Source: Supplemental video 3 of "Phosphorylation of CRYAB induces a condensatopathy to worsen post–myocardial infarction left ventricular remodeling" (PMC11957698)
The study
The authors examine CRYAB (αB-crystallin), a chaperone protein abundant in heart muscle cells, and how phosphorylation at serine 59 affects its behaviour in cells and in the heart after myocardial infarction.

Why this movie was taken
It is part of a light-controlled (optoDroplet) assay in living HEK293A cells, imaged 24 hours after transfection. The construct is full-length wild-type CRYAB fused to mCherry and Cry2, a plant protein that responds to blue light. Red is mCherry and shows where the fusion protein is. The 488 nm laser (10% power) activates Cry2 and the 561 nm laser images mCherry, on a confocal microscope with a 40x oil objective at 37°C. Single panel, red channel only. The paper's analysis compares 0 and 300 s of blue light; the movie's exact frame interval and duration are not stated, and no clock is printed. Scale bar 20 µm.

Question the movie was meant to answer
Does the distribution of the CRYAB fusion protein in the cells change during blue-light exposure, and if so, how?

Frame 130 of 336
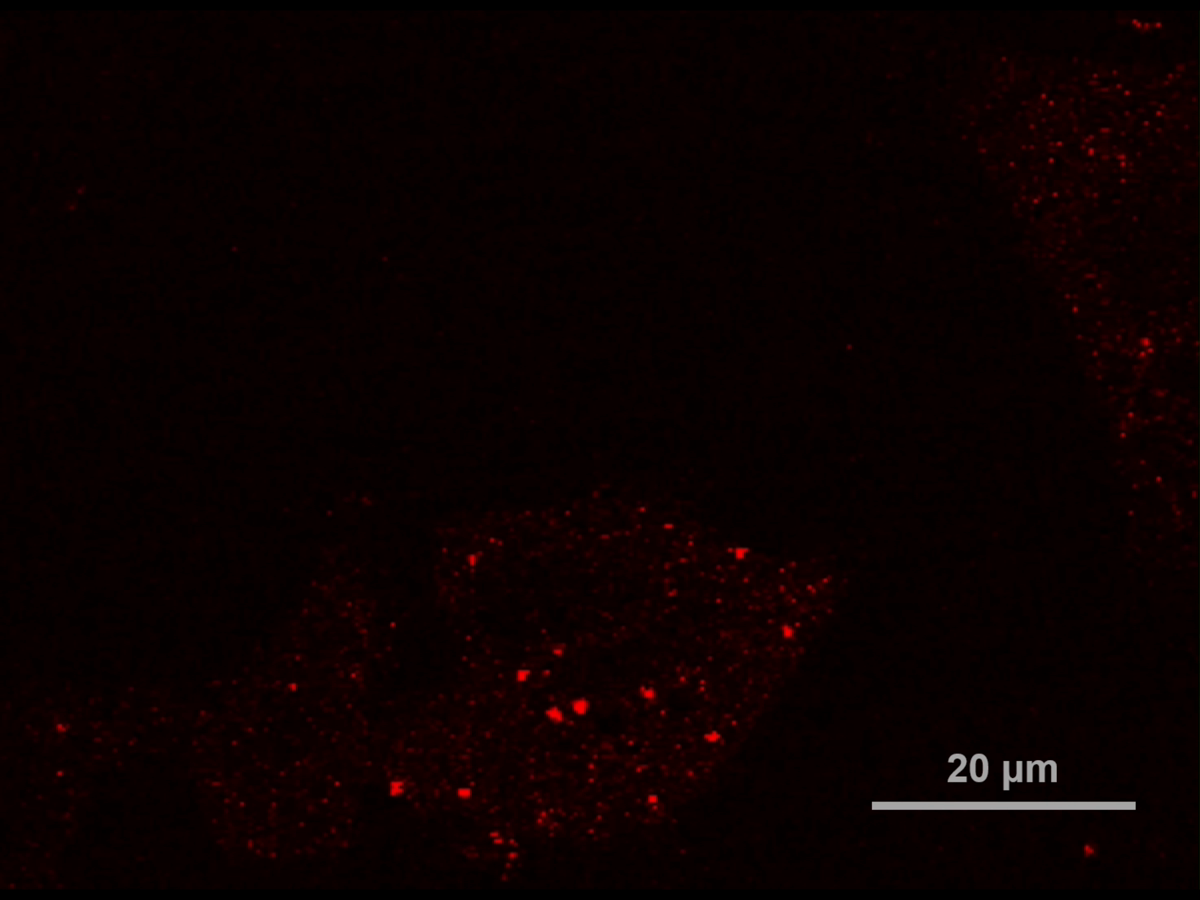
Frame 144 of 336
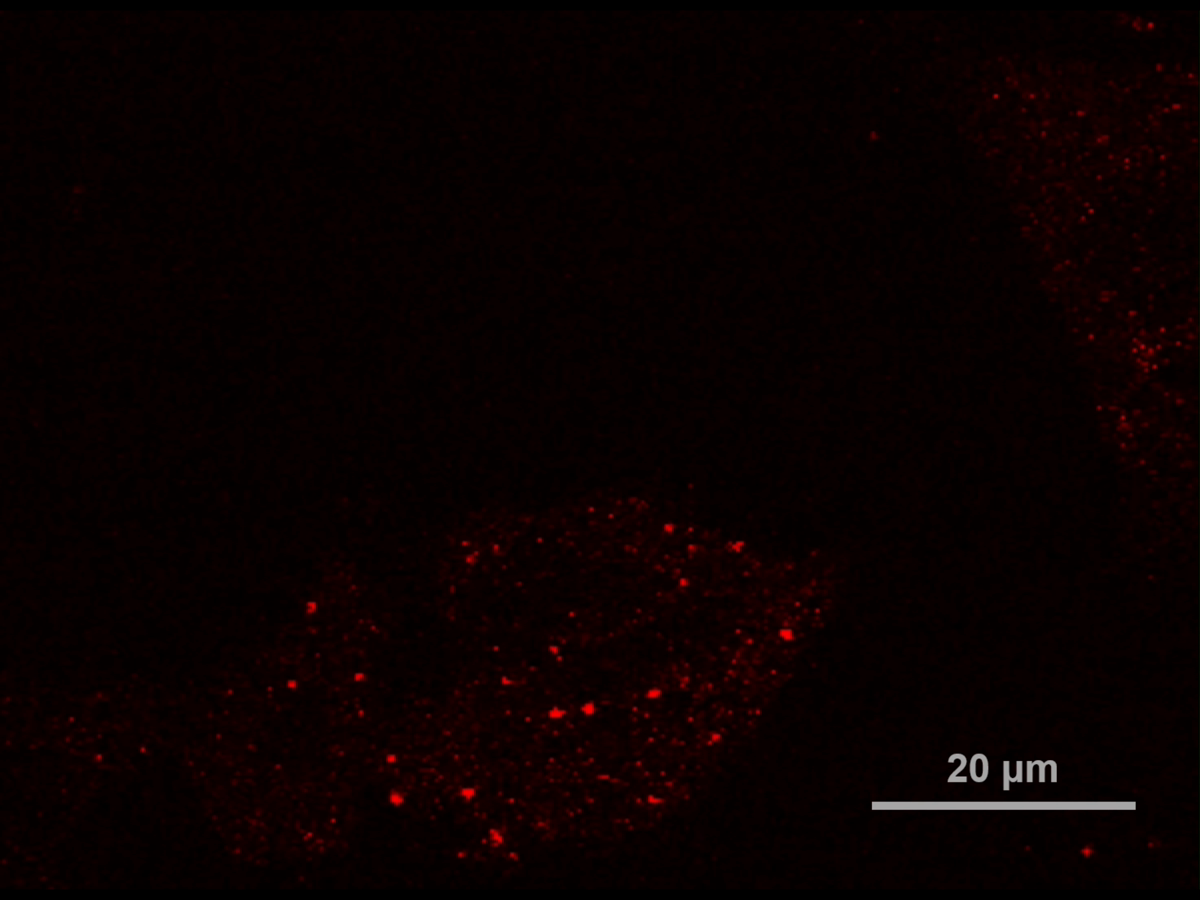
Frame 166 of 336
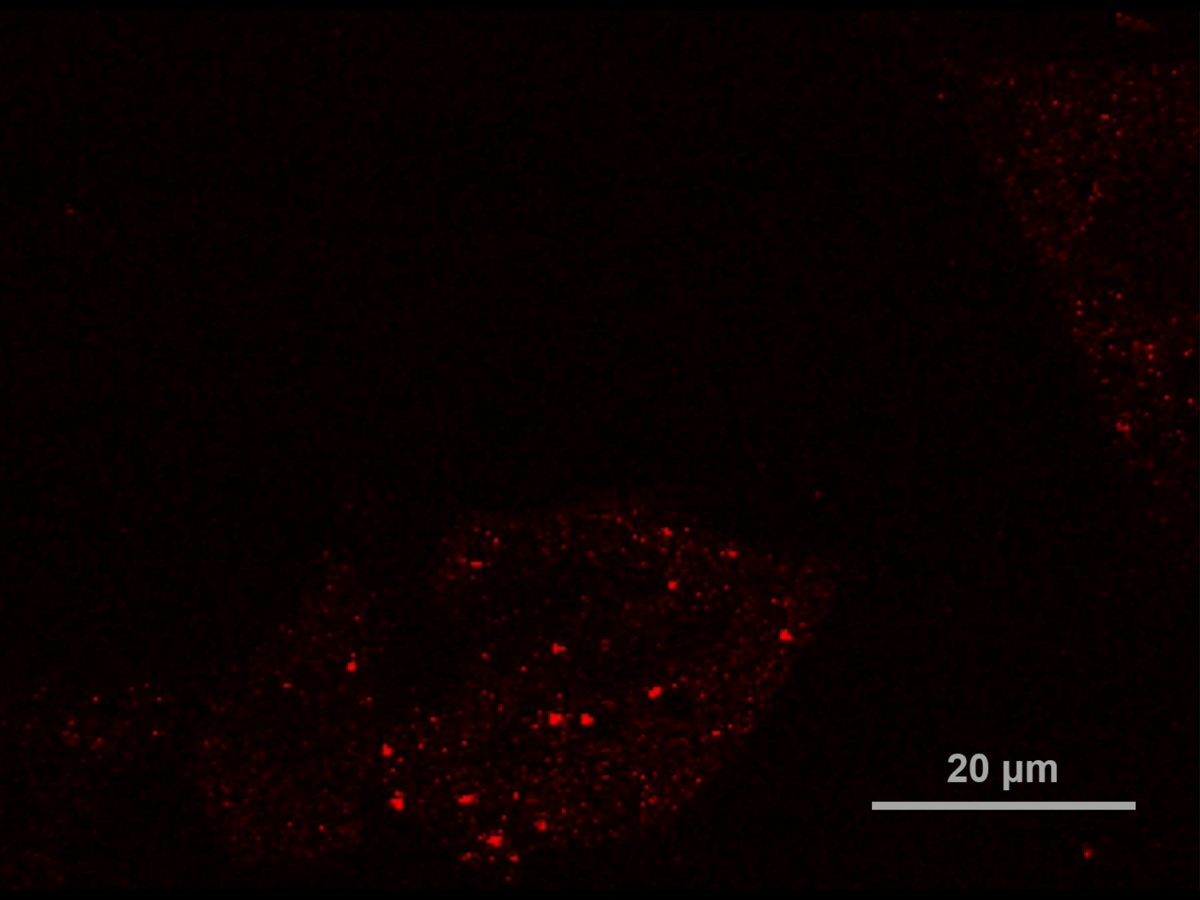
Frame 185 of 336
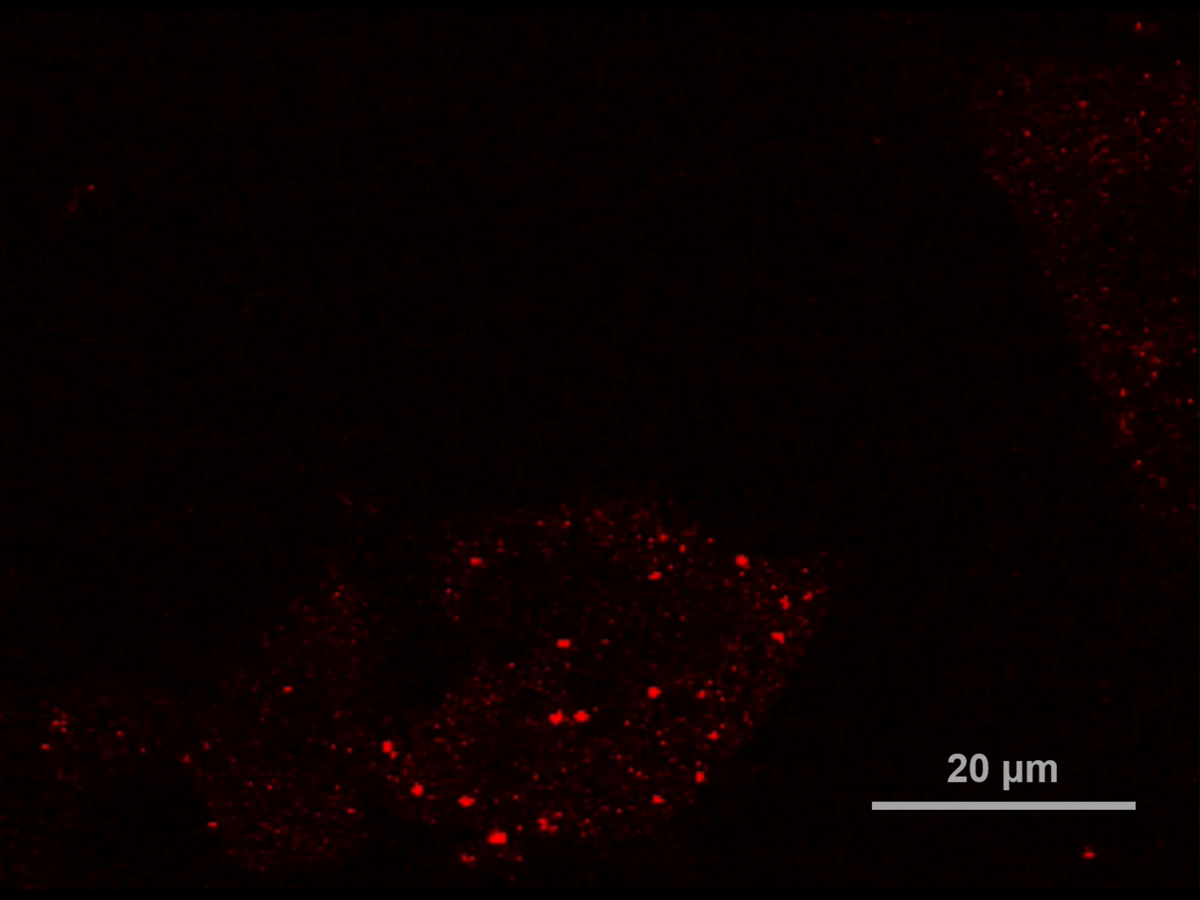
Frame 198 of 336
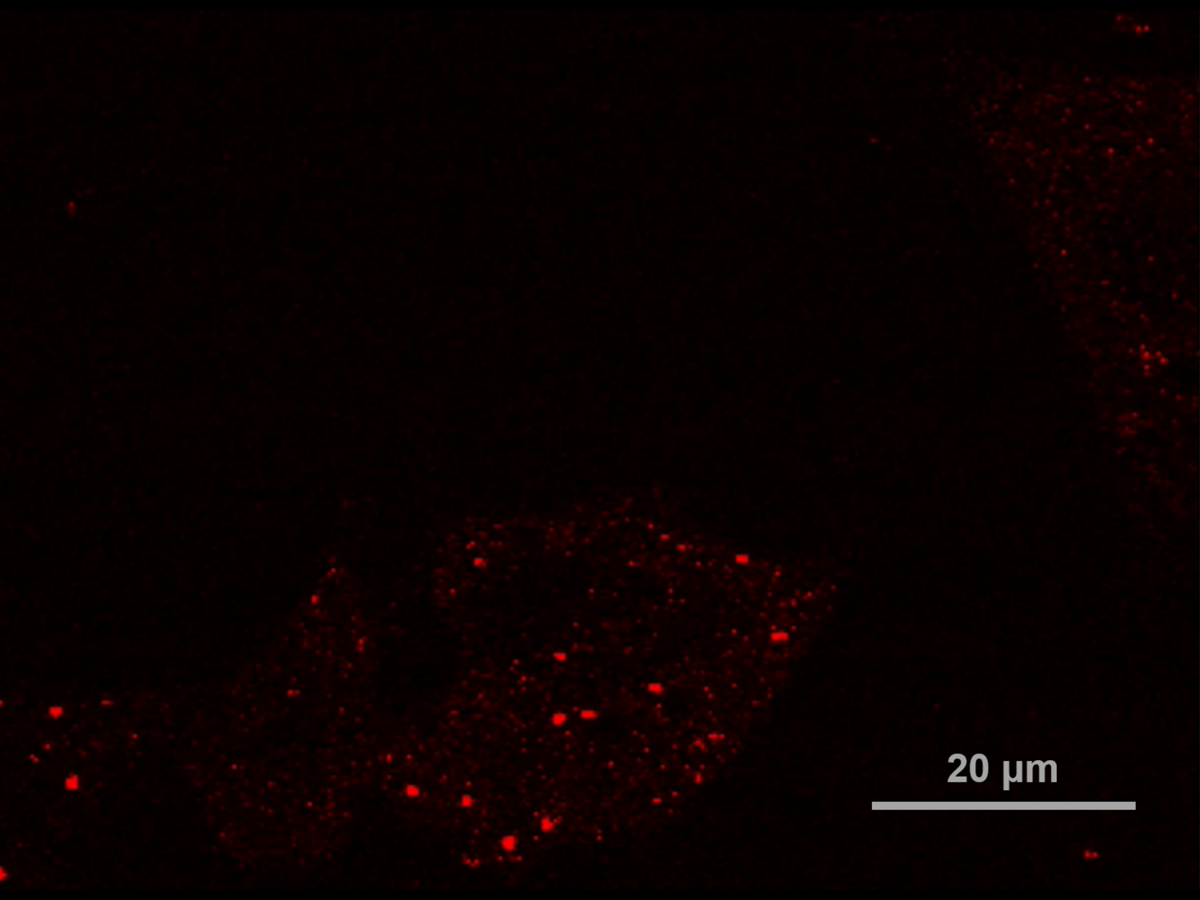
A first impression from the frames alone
A focus parked at one site for over 100 frames switches to one-way travel along the nuclear border. Seen: from about frame 125 to 245 a focus recurs within about 1 µm of one site at the edge of the dim oval. It then moves almost monotonically along that border, about 5 µm in total, toward the cell's outer side (intermediate positions at frames 249, 258, 268, 275, 284, 296 and 305). The lower pair, a few micrometres away, stays nearly still, so whole-cell drift cannot explain it. Inference: the park-then-run behaviour resembles release and motor-driven transport of a vesicle- or microtubule-bound assembly, or sliding along the nuclear envelope, more than free diffusion of a droplet. Identity is uncertain between updates, and two spots appear at frame 305. Some foci could then be cargo-associated rather than free condensates.

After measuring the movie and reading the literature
One protein spot slips between two nucleus-like areas
One light-induced CRYAB spot, of 30 tracked, jitters near one place and then shifts about 4 µm along a thin strip between two dim, nucleus-like areas while its surroundings stay still, but a single track at roughly 4.5 s per image cannot show whether something carried it or it wandered along a narrow channel.

What moved it could not be tested: there is no microtubule or nuclear label, no drug and no second wild-type cell. The movement itself is real, but it is one focus of 30 tracked, in one cell, with no verified repeat in five other movies.

The file holds 67 distinct images, most repeated about five times, so "100 frames" is about 20 independent looks. Through frames 110-245 a bright CRYAB focus stayed within 1 µm of one place. Between frames 240 and 304 it moved 4.2 µm, with nine forward steps, two pauses and one backward step. One focus of similar brightness lies on the path for most of this, so a single object is likely. At frame 305 two spots appear; the reported 5 µm includes that doubtful last step.

Its surroundings did not go with it. Twenty other foci moved 0.1-1.4 µm and the dim ovals a few pixels. The texture of the surrounding cytoplasm shifted slightly the opposite way, in a test that recovers a known shift. Drift, nuclear motion and bulk flow are therefore excluded.

The location needs correcting. The focus lay in a thin bright strip between two dim ovals, perhaps two nuclear lobes. Such a channel puts any motion, driven or not, onto a line, so following the border says little about a track. The focus had also gone out and back by 1 µm, and an earlier focus sat further along the channel.

The directionality tests disagree. Its parked mobility could not produce the run (P about 0.0001), and the run's MSD exponent is 1.44: something changed. Yet shuffling its steps gives p of 0.05-0.21, and in simulations 23% of sets of the other foci contain a random move this long, although in one dimension even the fastest give only 3-5%. The run was also picked by eye.

I narrowly favour a newly mobile droplet wandering in a channel (45%) over motor- or membrane-linked transport (42%), with succession of foci at 10%. The first reader's claim that it looks driven is neither established nor excluded.

The paper counts condensates and measures area and bleaching recovery; no figure or supplement viewed plots motion. Confinement with rare runs is already known: DCP1A condensates (about 2% of steps, nocodazole-sensitive) and polyQ aggregates in HEK cells (under 3%). What remains new is one CRYAB example. Faster imaging with labelled nuclei and microtubules, with and without nocodazole, would decide it.

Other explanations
1. Motor/microtubule-linked, or ER- or vesicle-linked, transport (about 42%). FOR: parked mobility cannot give the run, no bulk flow, neighbours still, rare runs known for other assemblies. AGAINST: n=1, permutation p 0.05-0.21, apparent speed about 0.08 µm/s against about 0.2 and about 1 µm/s in those papers (sampling may hide pauses), no label or drug.
2. Different foci in succession (about 10%). FOR: two spots at u61-62, split at u57-58, foci coming and going earlier. AGAINST: one focus of similar brightness through u46-u56.
3. Drift, nuclear motion or cytoplasmic flow (about 2%). FOR: ovals and texture do shift slightly. AGAINST: by far too little, and channel texture the other way.
4. Repeated frames or compression (about 1%): frames are repeated, but positions change only at true updates.

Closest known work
Nearest: PMC12262303 (opened). Hyperosmotic DCP1A condensates in U2OS are mostly confined by ER attachment; about 2% of steps are short directed runs (about 0.2 µm/s) abolished by nocodazole. Same: confinement then a rare run. Differs: protein, stimulus, many tracks, labels and drugs.
PMC6322900 (opened): polyQ aggregates in HEK cells mostly diffuse; under 3% make linear moves of 2 µm or more (about 1 µm/s), stopped by nocodazole. Differs: amyloid aggregates.
PMC2909917 (not opened; abstract opening): αB-crystallin interacts with tubulin and modulates microtubule assembly; that abstract shows no droplet motion.
PMC13604679 (opened): optoDroplets in HEK293T; passages read contain no motion analysis.
Left as new: only one CRYAB example, in an interlobe channel. No paper on movement of CRYAB optoDroplets was found in the searches made.

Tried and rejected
Drift and nuclear motion and bulk flow: rejected; a first attempt at the flow test failed on a software error. Constant diffusion at the parked mobility: rejected. Repeat in CRYAB-N: linking error. Repeat in CRYAB-C: undecidable. Travel past u60: ambiguous. Strictly one-way travel and 'edge of a single nucleus': not upheld.

